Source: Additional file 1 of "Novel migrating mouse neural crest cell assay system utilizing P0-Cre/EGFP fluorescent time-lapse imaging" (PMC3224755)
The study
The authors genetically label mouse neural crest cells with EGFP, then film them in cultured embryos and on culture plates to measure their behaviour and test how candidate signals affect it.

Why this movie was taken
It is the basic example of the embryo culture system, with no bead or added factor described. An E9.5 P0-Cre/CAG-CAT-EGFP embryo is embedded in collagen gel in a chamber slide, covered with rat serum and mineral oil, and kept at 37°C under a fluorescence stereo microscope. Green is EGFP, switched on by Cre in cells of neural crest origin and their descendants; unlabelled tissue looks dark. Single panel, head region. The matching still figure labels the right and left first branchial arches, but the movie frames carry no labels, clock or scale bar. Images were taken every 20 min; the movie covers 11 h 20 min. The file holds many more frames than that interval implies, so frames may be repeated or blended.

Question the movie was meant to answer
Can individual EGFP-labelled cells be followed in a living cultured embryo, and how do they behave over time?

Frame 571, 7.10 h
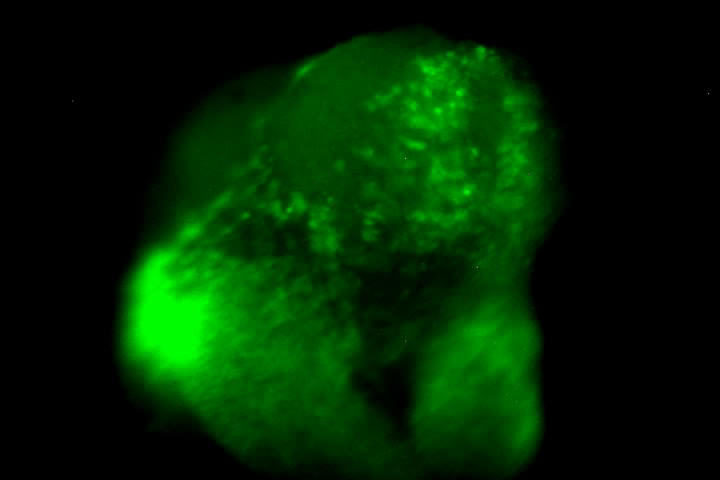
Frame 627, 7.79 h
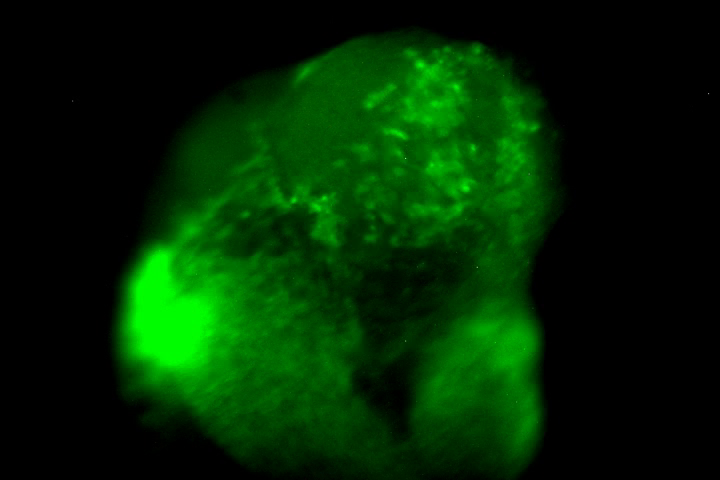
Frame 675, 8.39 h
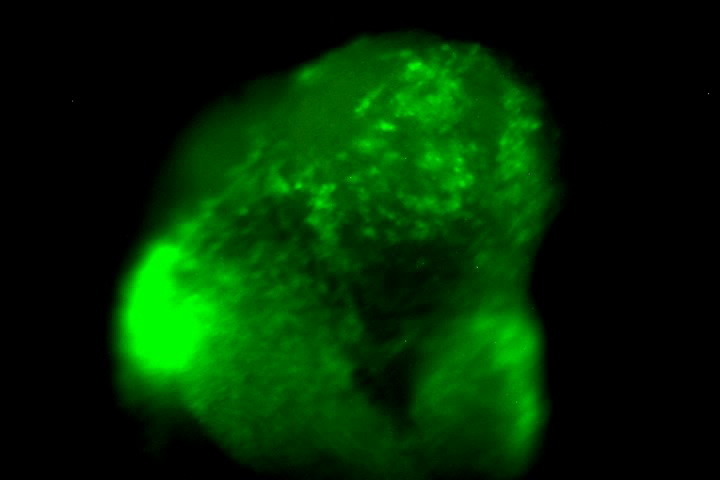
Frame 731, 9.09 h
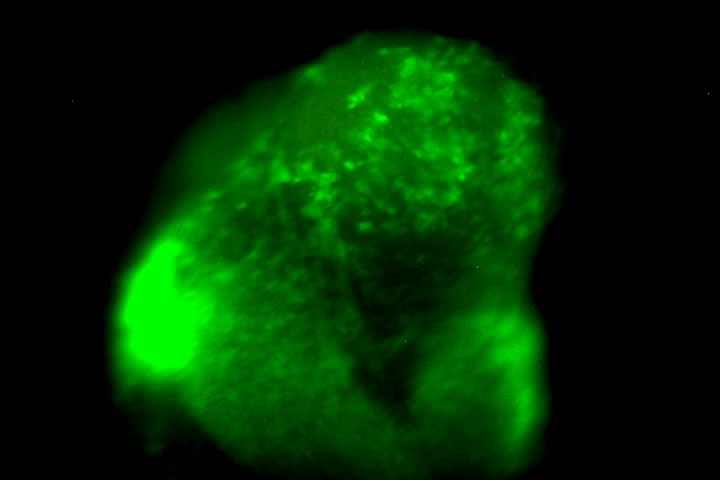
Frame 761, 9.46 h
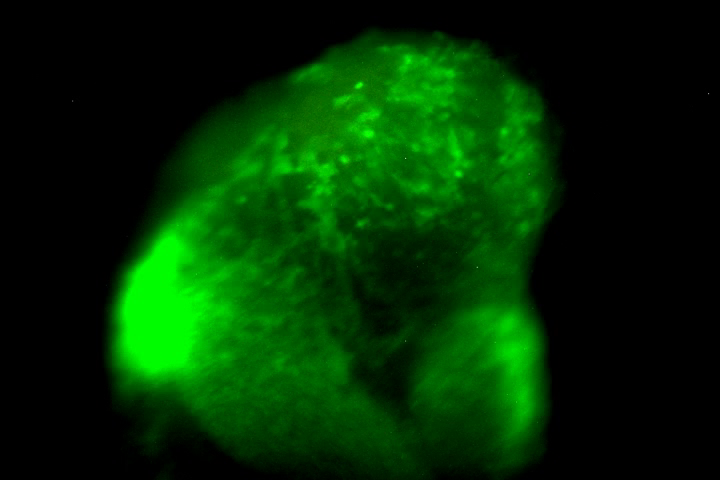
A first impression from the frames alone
A faint, ragged EGFP-positive outgrowth appears beyond the arch. Seen: this area is dark early. From about 7.1 h a dim, irregular, partly branched signal extends past the arch outline. It gets longer or clearer by 8.4-9.1 h and remains at 11.33 h, while the arch edge above it stays smooth. The notes do not mention it. Established: cranial crest readily leaves explants and crawls into collagen. Second-arch crest also lies just behind the first arch at this stage. Inference: either crest-derived cells are leaving the embryo into the gel, or rolling brings second-arch tissue into view. If it is emigration, this is the clearest free migration in the movie and also a sign of lost tissue containment.

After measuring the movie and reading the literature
Dim ragged patch appears below one arch
In one cultured mouse embryo a faint ragged green patch really does spread into view below one jaw arch, but it cannot be resolved into cells crawling outward, and without brightfield or depth it is most cautiously read as neighbouring embryo tissue brightening and shifting into view.

The tests that would decide this finding, a brightfield outline, a depth stack and the original images, are not available. One test that could be run went against my simplest explanation.

Seen in one embryo, at one of its two first arches: a dim, ragged EGFP patch below the outer flank. Its signal rises steadily from zero while nearby empty gel stays at zero. The faint onset is about frame 367, earlier than reported. The abrupt look near frame 571 is partly made by a background clipped to zero and a straight edge at y=432 on a compression block boundary.

Is it cells leaving the arch? Its lit area grows in 31 of 34 intervals, and the faintest contour reaches the bottom of the picture. That favours outgrowth. Against it, no cell or tip could be followed; the brighter contour stalls after frame 711; and the brightest spot moves outward in only 7 of 20 intervals and inward in 12. The texture is coarser than the resolved head cells, as expected of unfocused tissue.

Is it fixed tissue simply brightening? Not entirely. In the distal patch 37% of clearly lit pixels later lose half their signal, compared with 5% at the opposite flank, though 23% at the bottom edge. Its pattern also shifts abruptly around frames 637-651. It therefore moves or deforms as well as brightening; a loose membrane or debris also fits.

The paper's E9.5 side view has dim, speckled EGFP immediately behind the first arch. In the one other movie, tissue there brightens about tenfold inside a smooth outline, but that is a different view and a weak control. I therefore favour neighbouring embryo tissue brightening and shifting into view, at 58%, with second-arch identity only a guess. Emigration gets about 22%; the novel reading, emigration from an intact arch through its surface, 18%.

The source text does not mention the patch, and the darker final panel of Fig 2B leaves only small unlabelled bumps. Crest migrating out of explants is established, and crest behind the first arch is already in Fig 1b, so the two leading readings are of known kinds.

A by-product: the file has 61 distinct images, and Fig 2B's first panel looks like frame 397, 34 steps before the end. At 20 minutes each that is 11 h 20 min, so the full movie probably spans about 20 h.

Verdict: the patch is confirmed; its cause cannot be told from this movie; interest is low.

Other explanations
1) EGFP-positive crest or arch cells entering the collagen, about 22%. For: area grows in 31 of 34 intervals; dim front advances about 70 px (f441-f757); shape changes; one-sided. Against: 0 individual cells or tips could be followed; level-15 front stalls after f711; spot inward in 12 of 20 intervals; detached blob appears at the frame edge. 2) Loose membrane, torn edge, debris or dying tissue lit by scattered or own fluorescence, about 17%. For: ragged, one-sided, changing and relapsing pixels; loose material surrounds embryos in Fig 1a,c. Against: sustained brightening. 3) Pure display or codec artefact, about 3%. For: zero floor and y=432 edge. Against: coherent structure after f637, successive-image correlations mostly 0.85-0.95.

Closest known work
PMC3224755 (opened): nearest. Fig 1b already shows dim speckled EGFP caudal to the first arch in an E9.5 embryo; it does not show this patch changing over time. PMC7136076 (opened, passages): mouse cranial neural plate explants release migratory crest by 24 h and grow on hydrogel, fibronectin and collagen I; same capacity, but an opened 2D explant, not an intact arch in gel. Left as new only if emigration were proved: escape from an intact cultured arch. PMC2405773 and PMC3357402 seen as search openings only.

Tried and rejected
Following single cells or tips in contrast-stretched images: none resolvable. Rigid movement with the arch: rejected as a full account. Static tissue merely brightening: rejected as a full account by the relapse test. Pure codec artefact: fits only the y=432 edge. First boxes in a check were misplaced and that script failed partway; redone in a check, where the upper-left lobe box was still empty and is unused. My first report called the finding an artefact and gave emigration 15%; the new test moved me to a less certain position.

